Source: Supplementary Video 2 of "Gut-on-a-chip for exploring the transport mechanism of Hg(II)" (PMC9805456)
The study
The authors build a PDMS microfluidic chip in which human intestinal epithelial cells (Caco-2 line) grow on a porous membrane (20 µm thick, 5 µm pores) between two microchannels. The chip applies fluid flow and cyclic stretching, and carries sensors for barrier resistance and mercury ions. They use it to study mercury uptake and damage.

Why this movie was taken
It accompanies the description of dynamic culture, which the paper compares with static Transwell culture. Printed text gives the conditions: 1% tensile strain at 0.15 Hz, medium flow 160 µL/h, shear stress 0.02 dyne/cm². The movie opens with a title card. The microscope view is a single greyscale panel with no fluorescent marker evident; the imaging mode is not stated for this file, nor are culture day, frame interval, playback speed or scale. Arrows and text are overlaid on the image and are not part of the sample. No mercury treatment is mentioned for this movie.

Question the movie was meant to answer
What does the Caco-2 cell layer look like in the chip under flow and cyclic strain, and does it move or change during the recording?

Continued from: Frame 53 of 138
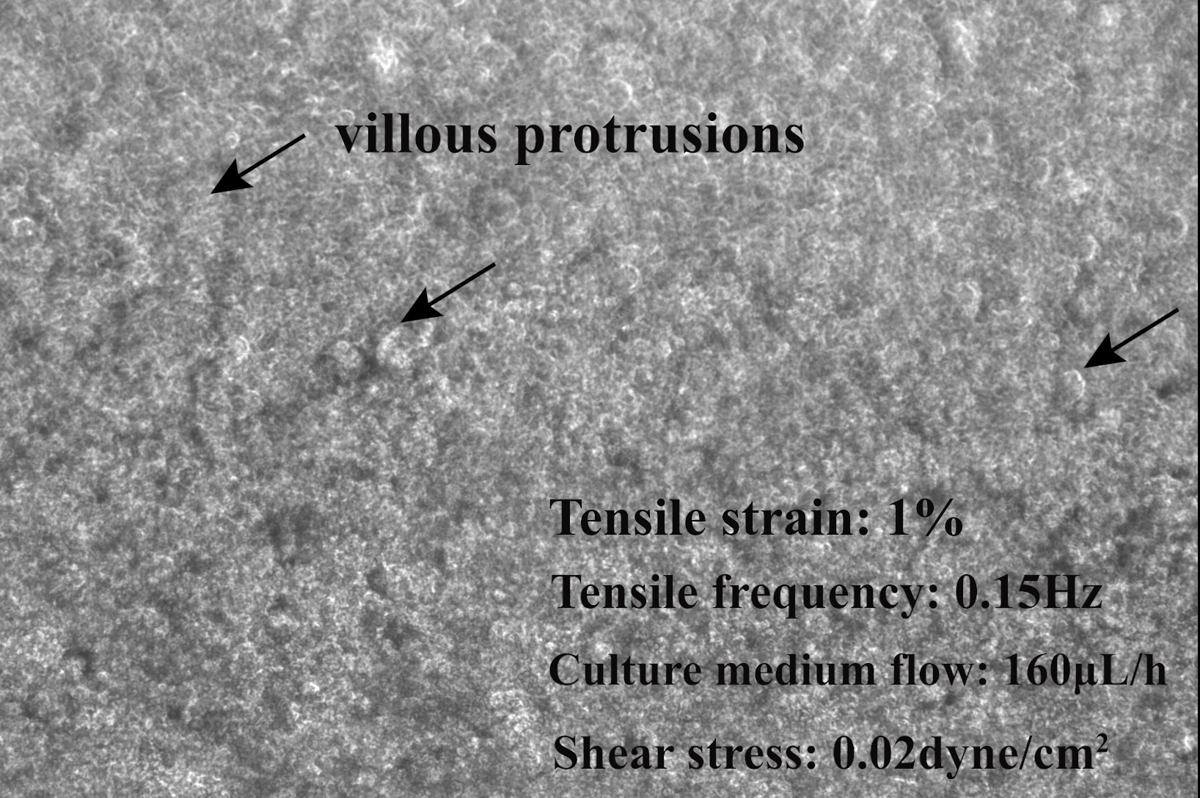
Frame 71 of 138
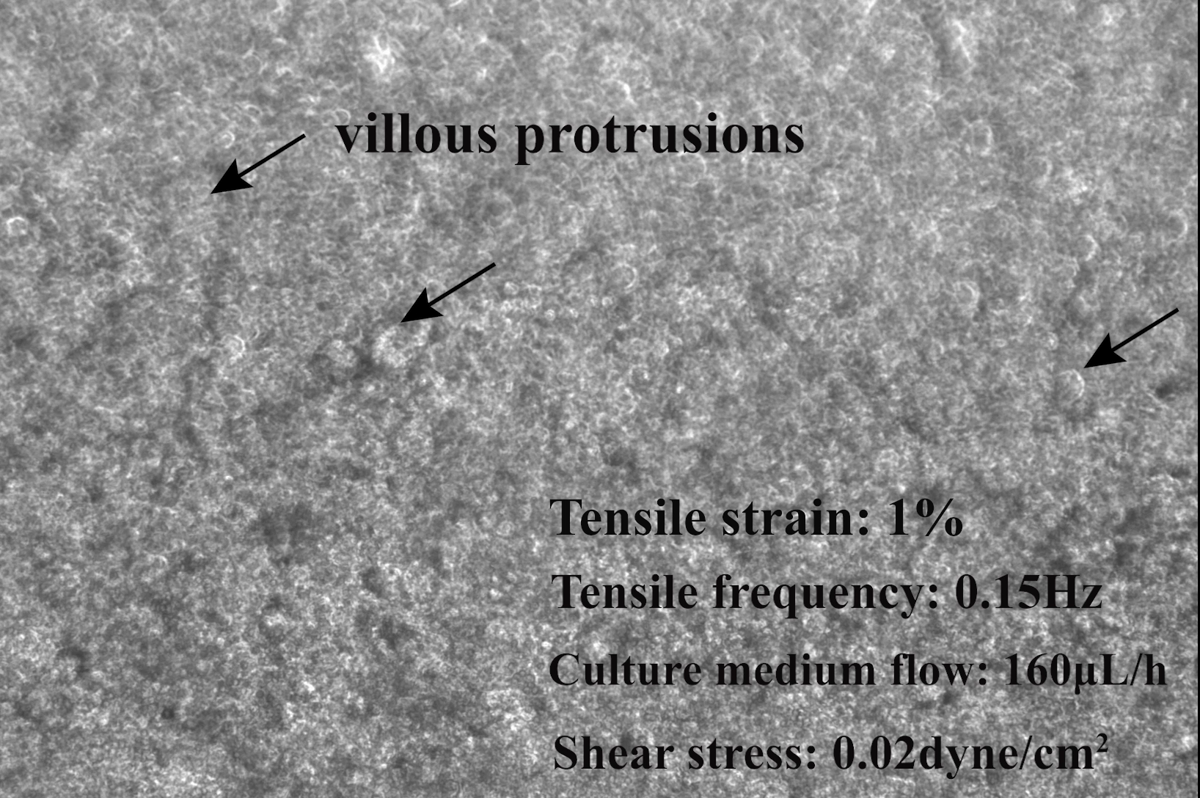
The Caco-2 layer has begun to stretch, probably because its membrane is being pulled. The cells lie still until about frame 60, then slide together: the first marked protrusion, the rimmed bodies near it and the dark streaks all move away from the protrusion at the third arrow, the first by about a tenth of its own width. At first the shift is mostly shared by the whole layer; then the spacing between cells widens steadily. The body at the third arrow moves only about a quarter as far, so by frame 71 the distance between the two protrusions has grown by about 0.5%, half the printed strain.

Every region follows one smooth gradient in displacement, and the dark patches move as their positions predict. That is how an attached, coupled sheet behaves when its support lengthens evenly; cells crawling on their own would break the pattern. The widening lies along a single axis, with no measurable change across it, so this is uniaxial stretch.

Some rims soften slightly, which may be an early shift in depth. No return is seen yet, so a repeating cycle is not shown. No gap opens and no protrusion forms or flattens.

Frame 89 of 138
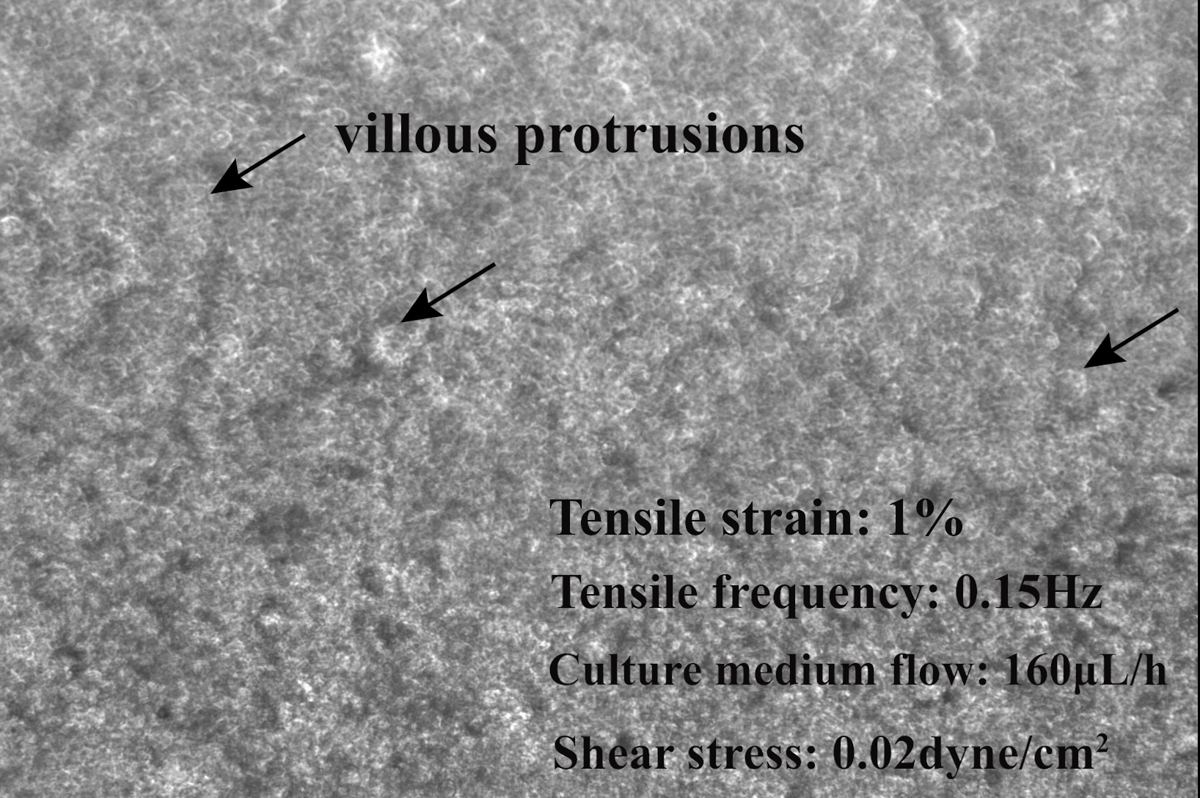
The Caco-2 layer is carried through the peak of its stretch. The spacing between cells keeps widening, reaching about 1.2% at frames 85 to 87, close to the printed 1%. All parts of the view lengthen by nearly the same amount and none narrows measurably across the stretch, so cells that follow the membrane must gain about 1% in area or become slightly thinner. The first protrusion slides to nearly twice its earlier displacement, while the body at the third arrow stays almost in place.

The turn then begins. By frame 89 the whole layer has shifted back a little together, while nearly all the strain remains, so movement of the support and stretching of the cells do not reverse at exactly the same moment.

The sheet probably also moves in depth as the membrane bows or tilts. The rims at the third arrow and beside the first protrusion soften gradually until about the peak, and the dark patches soften or stay unchanged. A shared loss of sharpness points to focus, since cells remodelling their actin would hardly flatten distant folds together; manual refocusing would look the same. The first protrusion largely keeps its bright rim, so it may stand at another height. No gap opens, and neighbours keep their arrangement.

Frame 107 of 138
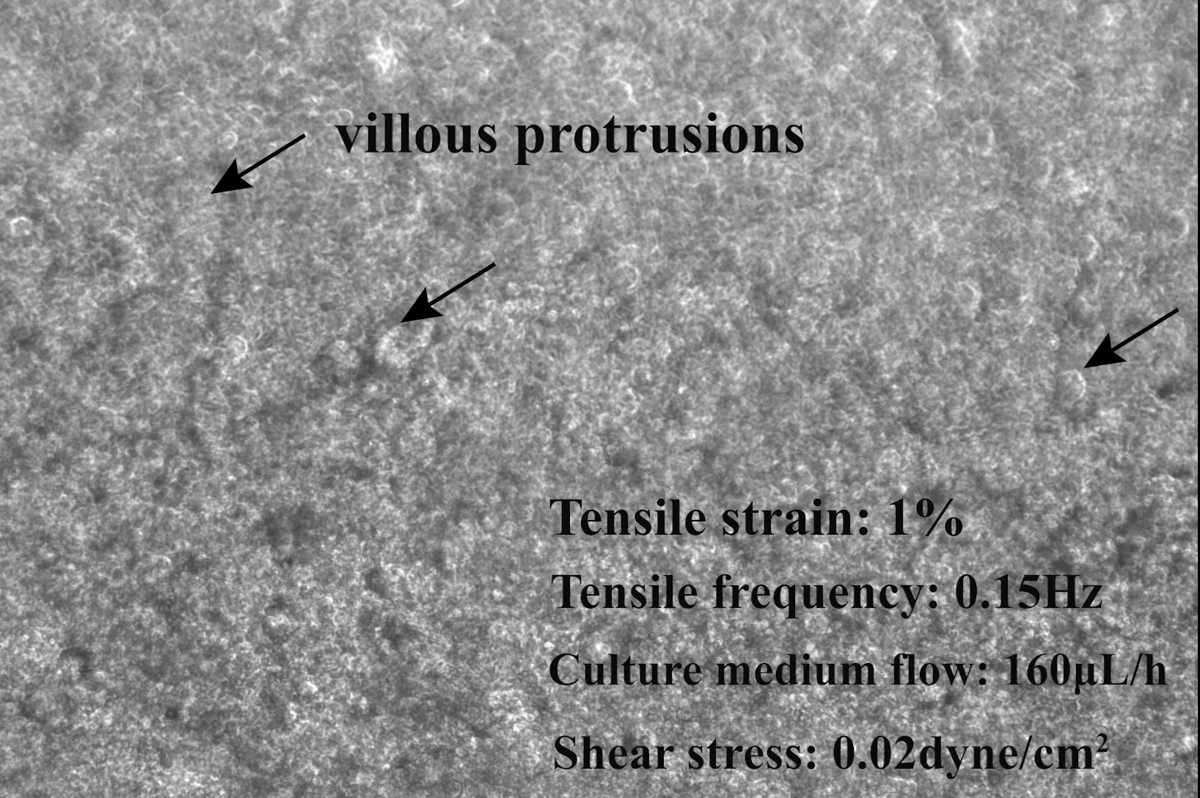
The Caco-2 layer is being carried back, probably because its elastic membrane shortens as the pull is released. The first marked protrusion, its rimmed neighbours and the dark streaks slide together toward the protrusion at the third arrow, reversing their earlier direction at a nearly steady rate. That far protrusion hardly moves, so the distance across the layer narrows: strain falls from about 1.2% to 0.3%. The release is therefore well advanced but not finished.

The depth change reverses too: the body at the third arrow and the small one beside the first protrusion regain most of their crisp rims. Sideways position, spacing and focus recovering together make one-way drift or manual refocusing alone unlikely, and favour a reversible stretch that also bows or tilts the membrane. The folds therefore had not flattened.

Strain falls evenly across the view, neighbours keep their arrangement and no gap opens, as expected if adhesions hold the cells to the membrane and junctions hold them to one another. One return stroke cannot confirm 0.15 Hz without a time scale.

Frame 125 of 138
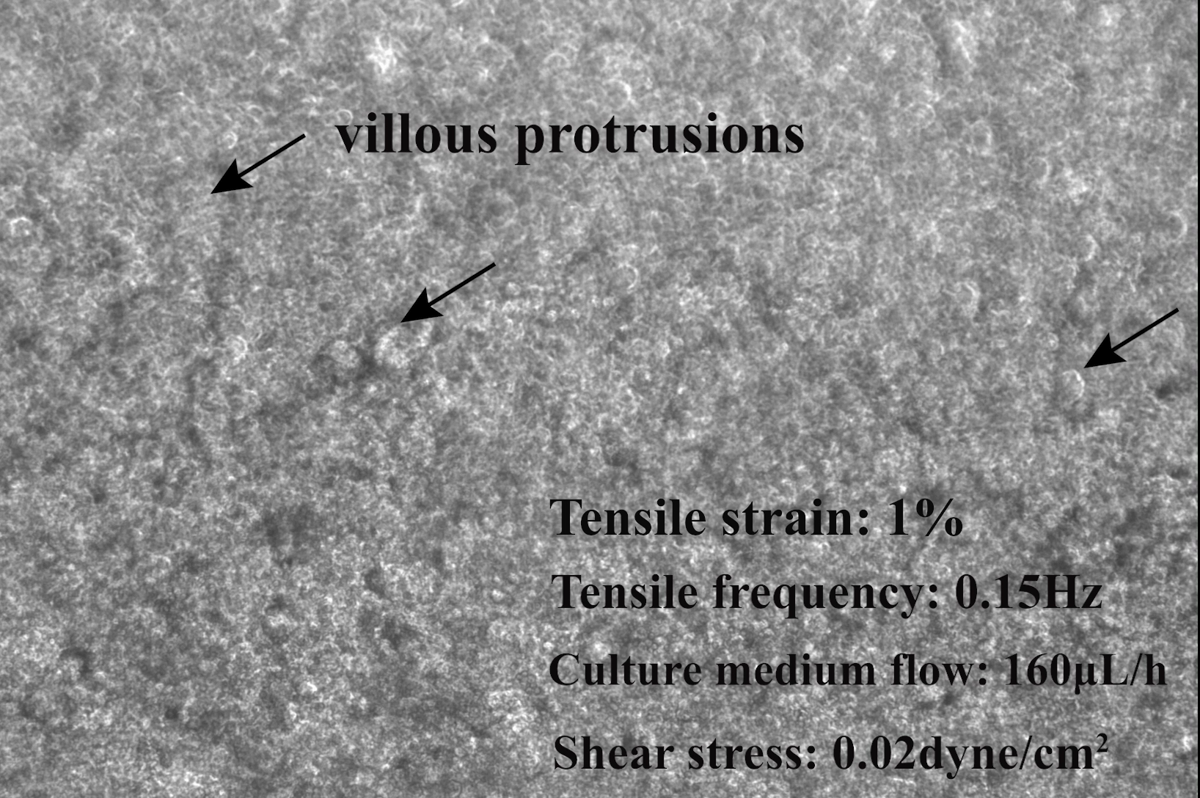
The Caco-2 layer finishes its return, rests, and is then pulled again, although the cells begin and end this interval in nearly the same places. The last of the stretch disappears by about frame 112. From then to frame 120 the cells lie still with crisp rims, and their spacing matches the relaxed layer before the first pull to within about 0.01%. At about frame 121 the first marked protrusion and its neighbours start to slide away from the third arrow's body once more, first as a shift shared by the whole layer and then with widening spacing, reaching about 0.15% strain by frame 125.

So full a recovery means that the membrane and its cells deformed elastically over this stroke: no measurable slippage, crawling or residual stretch was left. The sheet turned around at peak stretch without a clear hold, so its motion looks like pull, release and rest. A drive that only pulls would do this, since a relaxed membrane has nowhere further to return.

No gap opens and no protrusion grows or collapses. Folding and cell rearrangement in other epithelia take hours to days, so one short cycle says little about slower remodelling.

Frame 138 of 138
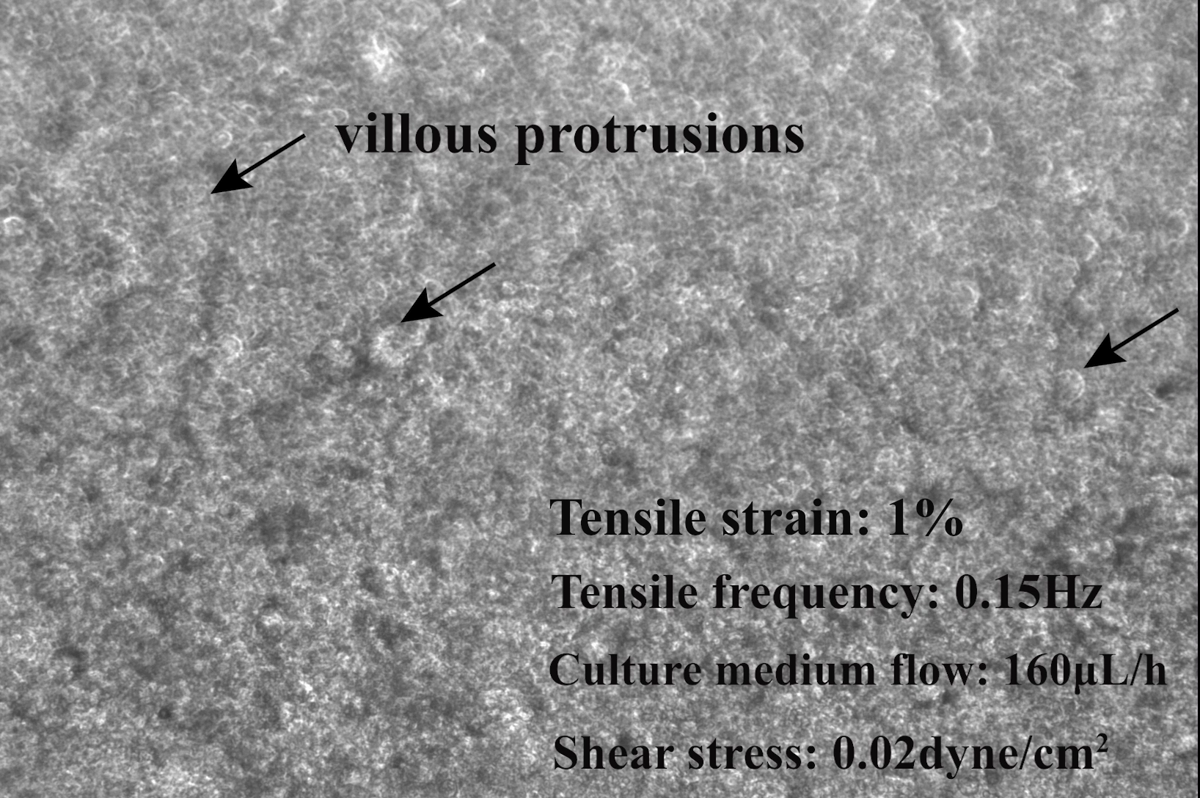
The Caco-2 layer is well into its second stretch, so the passive cycle repeats. The first marked protrusion, its rimmed neighbour and the small bright-rimmed body beside them slide further away from the protrusion at the third arrow, the first by about a tenth of its own width, in the same direction as before. The far protrusion hardly moves, so the spacing between the two keeps widening, from about 0.15% to 0.84%. At a similar time into the first pull the strain was about 0.9%, so the cells follow almost the same path twice.

The depth change also returns: the far protrusion and the small body lose some of their crisp rims as the strain rises. This recurrence supports a membrane that bows or tilts when stretched, and makes chance drift or refocusing unlikely.

The second pull began 61 frames after the first, but without real timing 0.15 Hz cannot be checked. The recording stops before this stroke peaks. The layer ends without visible gaps or rearrangement, consistent with attached, coupled cells; the movie shows existing relief being carried and stretched, not folds forming, and does not test barrier function.

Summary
Caco-2 cells form an absorptive-type epithelium. In other cultures, integrin adhesions hold it to its support, while adherens and tight junctions couple and seal neighbours. Here the layer sits on a stretchable porous membrane under gentle flow. Times are frame numbers because no frame interval is given.

Titles and labels precede the first cells, at frame 44. By frame 53 nearly the whole field is uncovered and densely packed, with scattered rounded, bright-rimmed bodies, some labelled villous protrusions. The cells lie still until about frame 60. The sheet then slides and lengthens along one axis, reaching about 1.2% strain at frames 85 to 87, evenly across the view and without measurable narrowing across that axis. Several rims lose focus as strain rises, so the membrane probably also bows or tilts. The stretch is released by about frame 112, the rims are crisp again, and the cells rest to frame 120. A second pull starts at about frame 121 and has reached 0.84% strain when the movie ends. Neighbours keep their arrangement throughout and their spacing recovers to within about 0.01%, consistent with passive, elastic deformation of an attached sheet.

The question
The movie answers this largely. The Caco-2 layer looks confluent, with scattered raised bodies and no visible bare membrane (frames 52 and 53). It moves and is truly stretched: distant cells separate by about 1.2% at the peak, close to the printed 1%, return to their original spacing, then separate again. The cells show no lasting change, crawling or fold formation.

The frequency is not established. Successive pulls begin 61 frames apart. A companion clip of the porous membrane, printed as 0.15 Hz at double speed, repeats about every 28 frames; the two would roughly agree if this movie runs at normal speed and both share a frame rate, which is not stated. With no unstretched, no-flow control, no height measurement and no barrier assay, the movie cannot show what caused the protrusions or whether the junctions seal.

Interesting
First, cells near the first protrusion travel much further than those at the far one, yet all are strained by about the same amount: 1.16 to 1.24% at the peak in different parts of the view. Distance travelled is therefore a poor guide to the load on a cell. I am confident of the even strain, moderately of the accompanying depth change. Beads embedded in the membrane, tracked in three dimensions with and without cells, would show whether cells on raised folds are strained as much as the membrane below them.

Second, the layer follows pull, release and rest, with no clear hold at peak. The cells are thus loaded in one direction from a relaxed state and have a short unloaded pause in each cycle, which could let stretch-activated channels such as Piezo1 recover. Confidence in the waveform is fairly high, though only one full cycle is seen; the channel idea is a guess. Calcium imaging beside the actuator signal, with and without the pause, would test it.

Third, the rimmed bodies are scattered and vary in size, and the second arrow marks no clear body. They may include low folds, fluid-filled domes and rounded or extruding cells; confidence in such a mixture is low. Confocal stacks of nuclei, actin and ZO-1 would separate them. Domes arise when cells pump fluid beneath the layer (PMC10690596), so they should shrink when ouabain blocks the sodium pump.

